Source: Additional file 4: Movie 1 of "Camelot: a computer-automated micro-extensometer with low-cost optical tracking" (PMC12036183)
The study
The authors build a low-cost device that stretches small plant samples with a stepper motor while a force sensor records load and a camera takes an image at each step. They test it on Arabidopsis hypocotyls, onion epidermal peels and Arabidopsis leaves.

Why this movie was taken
The caption says it is a sequence of digital microscope images of an Arabidopsis xxt1 xxt2 hypocotyl (a double mutant lacking xyloglucan in its cell walls) during stretching. This is unsure: the first frame shows a field of many long parallel lines, with no pen landmarks or mounting stickers, and the frame proportions fit the microscope camera the paper used for onion peels, so the sample may be an onion epidermal peel. No fluorescent marker is described for either sample. Single panel; no clock or scale bar is seen in the two frames checked. Frame interval, scale and stretch direction are not given.

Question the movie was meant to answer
How does the sample move and change shape as it is stretched step by step, and can features on it be followed to measure deformation?

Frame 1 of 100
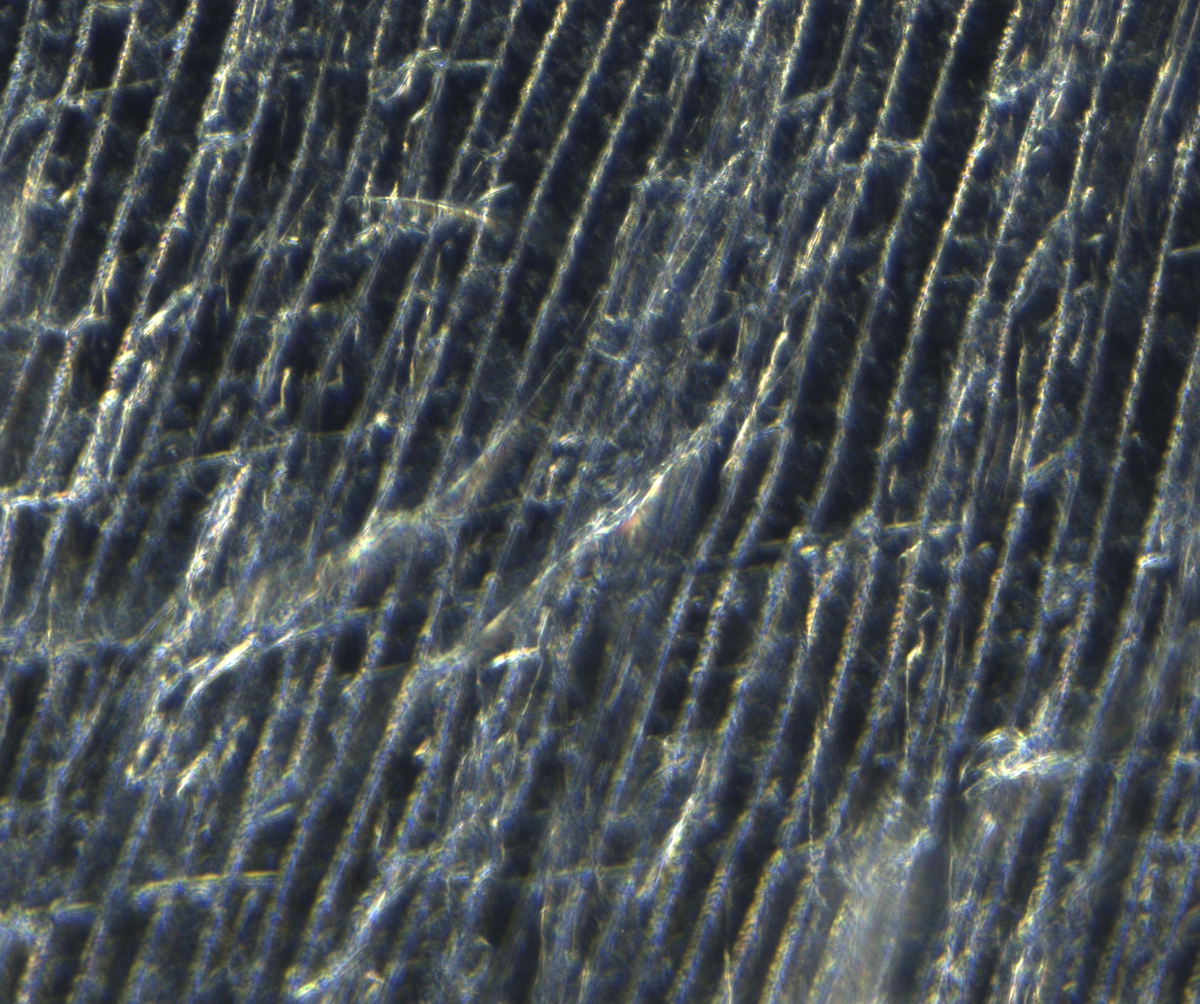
The sample is a sheet of plant epidermis whose long cells lie side by side in near-parallel files. That pattern fits an onion epidermal peel better than a narrow Arabidopsis hypocotyl, though I can't settle the identity from this frame. Without a label, contrast comes from light scattered by the walls: the side walls between neighbours form long bright ridges, and a few short bridges between ridges are probably end walls.

In living epidermis, turgor puts the walls under tension, and the outer wall carries much of that load. Stiff cellulose microfibrils sit in a matrix of pectin and hemicelluloses such as xyloglucan, which influences how fibrils bond and slide. If this is a peel, the cells were probably torn open, leaving mainly outer wall with stumps of side wall; the frayed bright fragments fit that. The motor would then replace turgor as the source of tension, and the test is how far the wall network stretches, reorients or slips.

At this first step the sheet looks incompletely taut. Oblique folds cross several files and side walls bend near them, suggesting slack or uneven tension, although peeling creases could look the same. The wall junctions and torn fragments are distinctive enough to serve as natural landmarks for measuring strain.

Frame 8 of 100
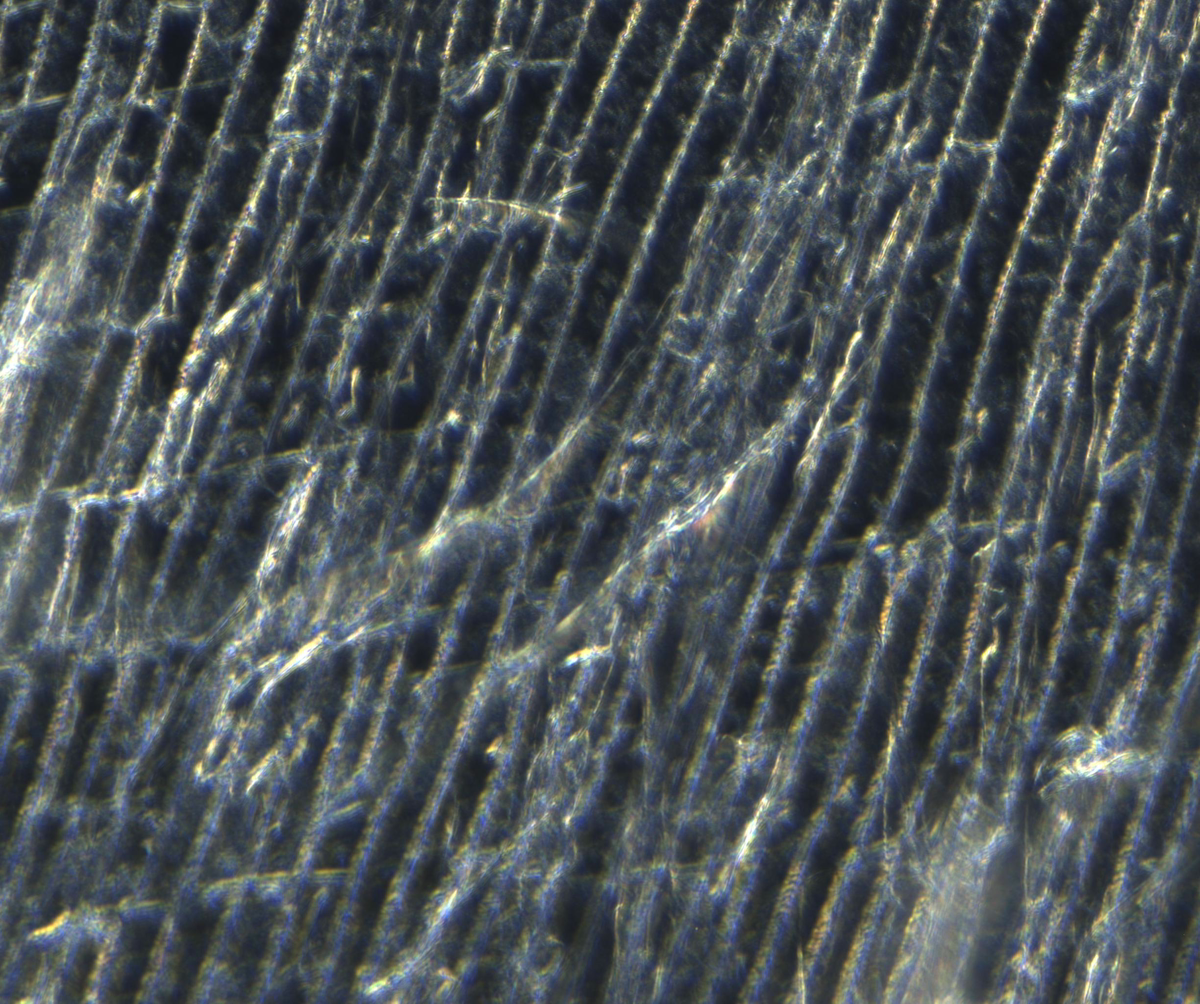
The epidermal sheet is carried along mostly as a rigid body, but it already widens slightly across its cell files. Side walls, end-wall bridges, torn fragments and the thin fibre lying across the files all shift by about one and a half cell widths. Landmarks on the leading side go nearly a tenth farther than those on the trailing side, which works out at about 0.7% extra width, spread evenly over the patch.

Points along the files draw together by roughly 0.3%. Widening in one direction with contraction in the other is what a sheet under tension would do, and a simple shift toward the lens would enlarge both. The oblique folds and bent side walls travel with the tissue without visibly flattening, so part of the load probably passes outside them, although small wrinkles could be opening and giving some of this gain.

The travel lies about 20 degrees off a right angle to the files. If the drift follows the pull, the load tends mainly to widen cells rather than lengthen them, with some tendency to turn the files. The wall landmarks stay recognisable throughout, which supports using them for tracking: strain shows as differences between their displacements, not as this shared movement.

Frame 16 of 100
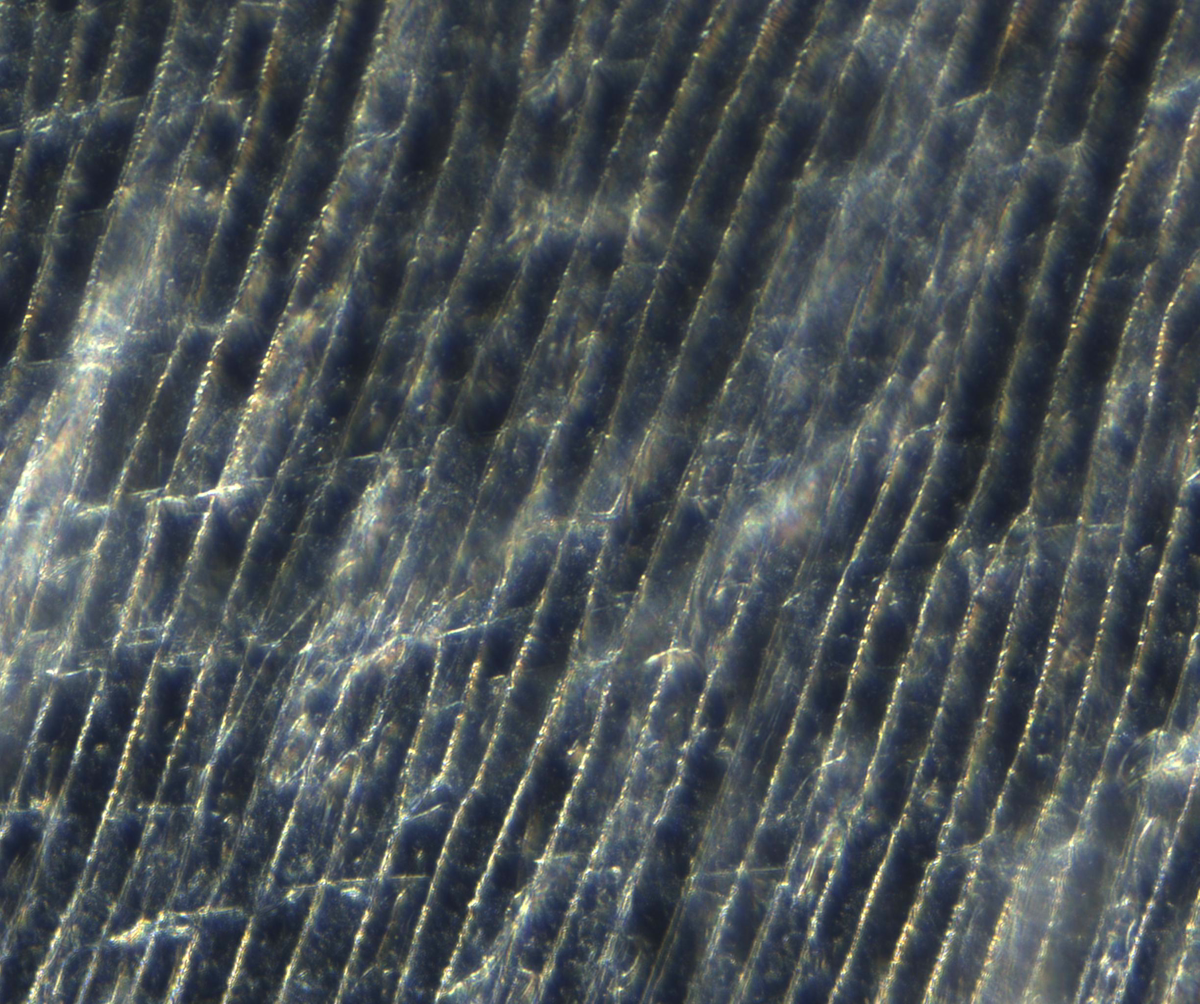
The epidermal sheet keeps travelling across its cell files at a steady rate, about one and a half cell widths this time, and widens by a little under 1%. End-wall bridges, torn fragments and the fibre keep nearly the same arrangement. Landmarks on the leading side move about 7% farther than those on the trailing side, so the slight widening seen earlier continues at a similar rate.

The sheet also shifts in depth relative to the focal plane, in stages between frames 9 and 15. The fibre, raised folds and frayed fragments blur, while the side walls resolve into thin, beaded lines at another level. Tightening could have lifted or lowered the sheet, or someone refocused. The folds' fading is therefore not proof of flattening: side walls still bend beside them, so slack probably remains. The depth change also makes any contraction along the files unreadable over this interval. Wall junctions now look like the safer landmarks, since fragments at other depths drop out of focus.

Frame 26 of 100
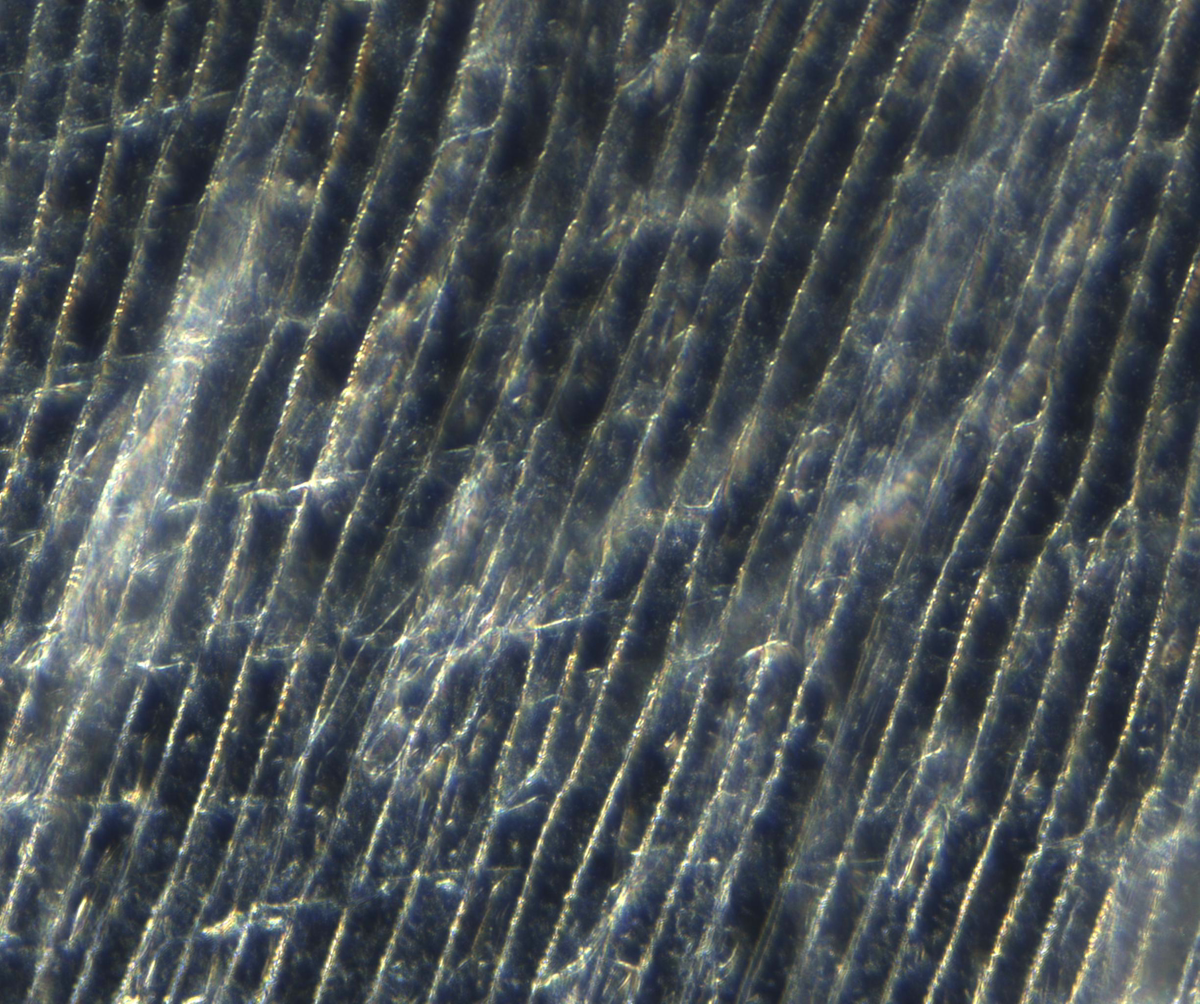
The sheet is clearly widening slightly across its cell files, on top of the steady travel imposed by the motor. Matched end walls and torn fragments on the leading side moved roughly a tenth farther than those on the trailing side, which works out at about 1% extra width. That gradient repeats the one noted before. Points along the files draw together by about 0.3%, so the sheet contracts sideways to the pull by roughly a quarter to a third as much as it widens.

Walls in frame 21 are smeared across the files, along the travel axis, as if it was exposed during a motor step or vibration. This supports a pull mainly across the cells.

Such a small widening could come from folds opening or from the wall's fibril network beginning to strain. The oblique folds and bent side walls persist, so unfolding probably still contributes. No new tear or separation between cells appears, and landmarks return intact after the blurred frame.

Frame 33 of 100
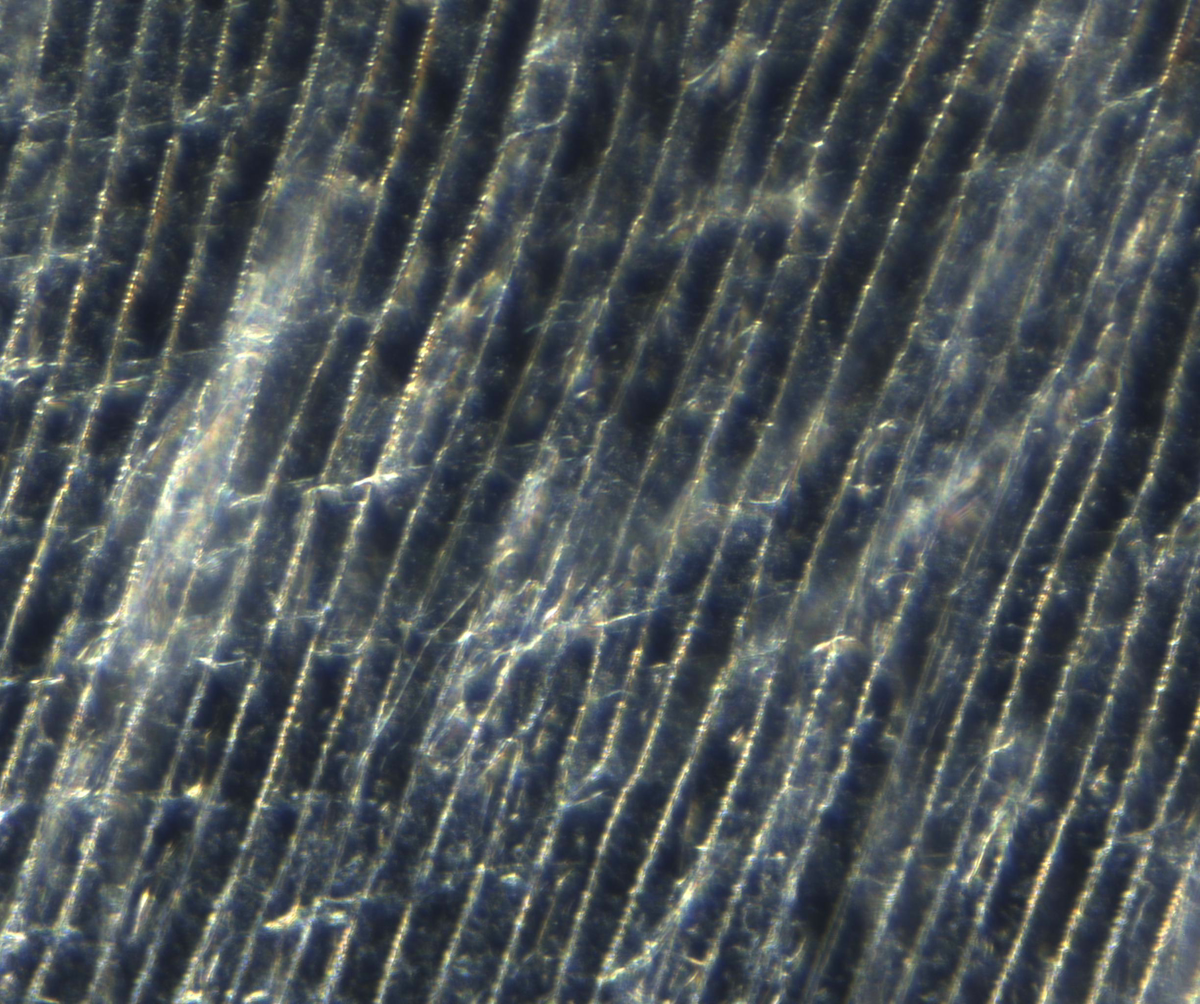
The sheet keeps widening across its cell files, and the extension is spread over many cells rather than concentrated at one fold. As it travelled a little over one more cell width, torn fragments on the trailing side moved least, mid-sheet end walls an intermediate distance, and leading-side end walls roughly a tenth farther. That is about 0.8% extra width, only slightly faster per step than before.

An even gradient is what a continuous wall would give if its cellulose network were sharing the load, with fibrils bending, reorienting or slipping in the matrix. In stretched Arabidopsis leaf epidermis, early strain is explained by microfibrils reorienting and bending, and sideways contraction is then limited [PMC12354786]. Contraction of about 0.2% along these files would suit that, but many small wrinkles opening together could look much the same. The oblique folds persist with little change, so they probably aren't supplying most of the gain, which weakens my earlier emphasis on unfolding.

Frame 27 is again smeared along the travel axis, but the same end walls and fragments return intact, with no visible tearing or cell separation.

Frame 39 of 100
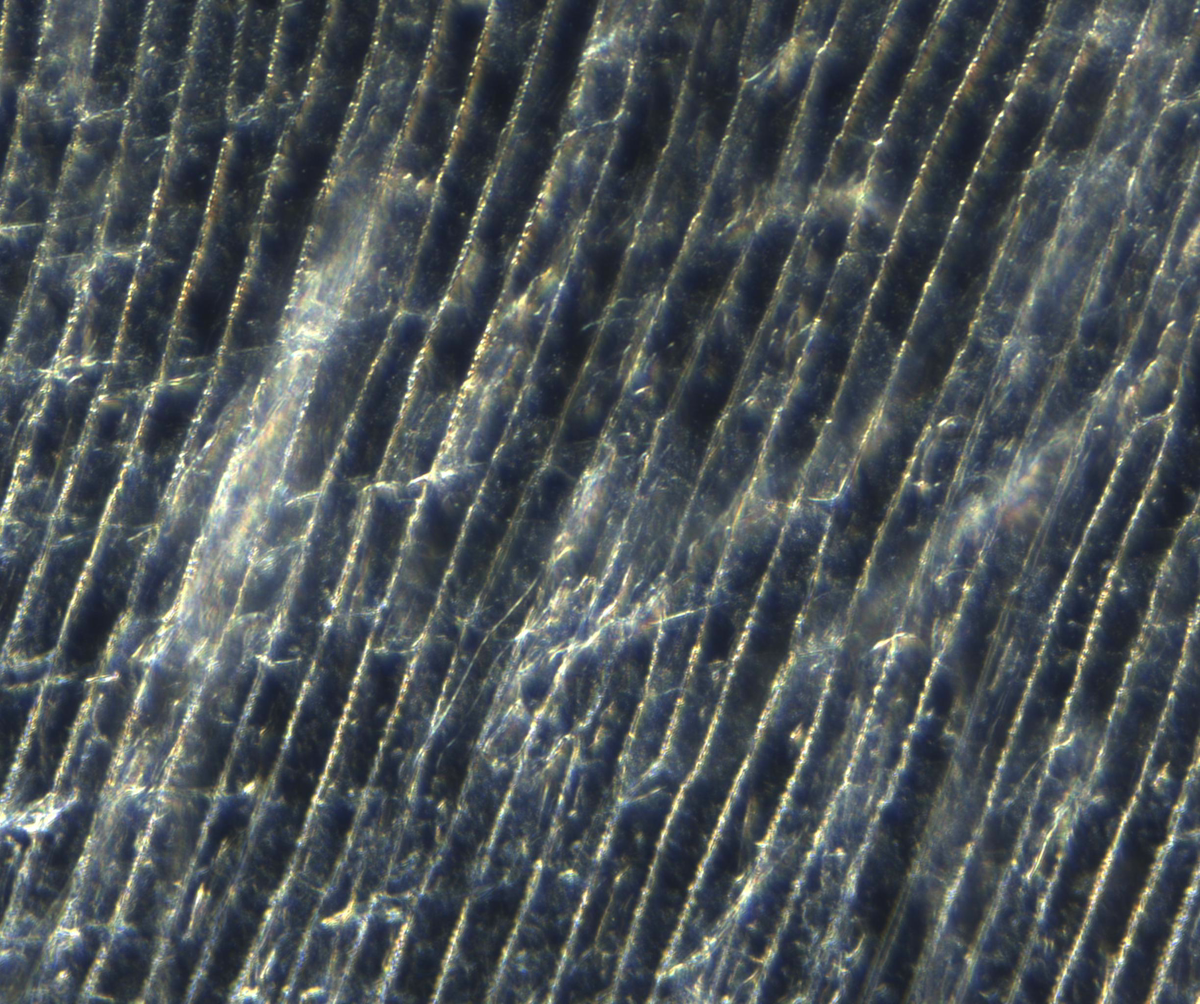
The sheet is still widening across its cell files, and the files appear to stay joined as they take the load. While the tissue travelled about one more cell width, end walls and fragments on the trailing side moved least, mid-sheet ones farther, and leading-side ones roughly an eighth farther. That is about 0.7% extra width, a slightly higher rate per step than before. The widening is now a little stronger toward one end of the visible files, nearly 0.9% against 0.7% at the other, because trailing tissue there lags most.

A pull in this direction must cross every boundary between neighbouring cells. If this is an onion peel, the load probably passes through the continuous outer wall and the pectin-rich junctions beneath it, where weak adhesion would open gaps between files. I see none, so widening within the cell faces is more likely than separation. In onion, cellulose in the outer wall lies in layers of differing orientation, so some fibrils could resist this pull directly while others are spread apart.

The broad oblique folds and bent side walls persist, so tension still hasn't flattened them. Contraction along the files stays small, about 0.2%.

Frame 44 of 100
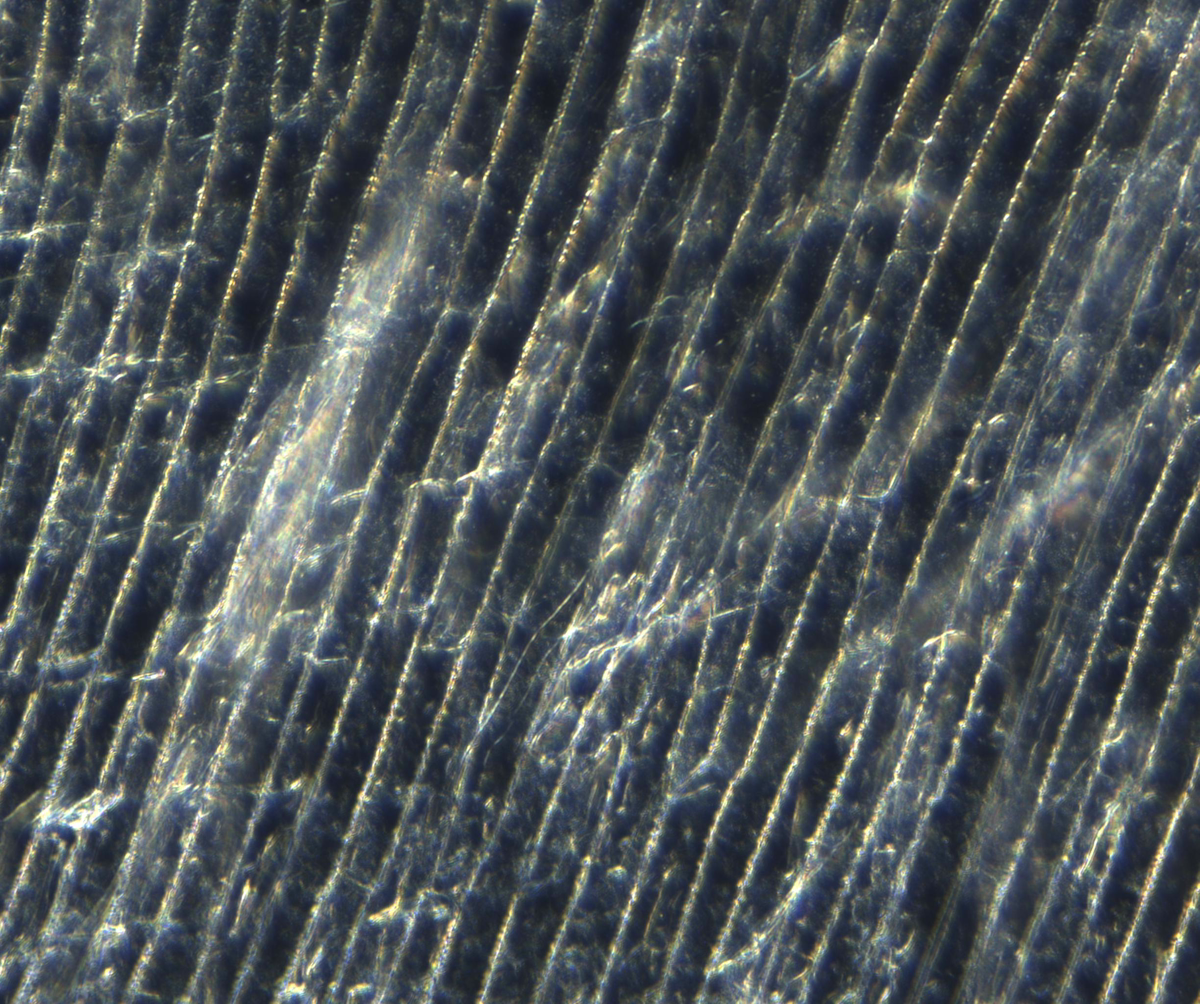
The epidermal sheet keeps widening across its cell files without slowing. Over just under one cell width of travel, leading-side landmarks go about an eighth farther than those on the trailing side. That is about 0.65% extra width in only five frames, so the rate per step has crept up rather than fallen.

The leading side still moves at the pace it has kept since the focus settled, while the trailing side advances a little less with each step. If the fixed grip lies behind the trailing side, the material there is giving less and this patch is taking a growing share of the imposed stretch. The share is still small: most of the travel must come from tissue or mounting outside the view.

The patch has not become stiffer than its surroundings, as it would if locally engaged cellulose were arresting it. Without the force record I can't tell whether its walls are softening or whether load is being redirected into it. Widening remains slightly greater toward one end of the files, where the trailing flank lags.

Frame 40 is smeared along the travel axis, after which the same landmarks return. The files remain joined, the oblique folds persist, and contraction along the files is again about 0.2%.

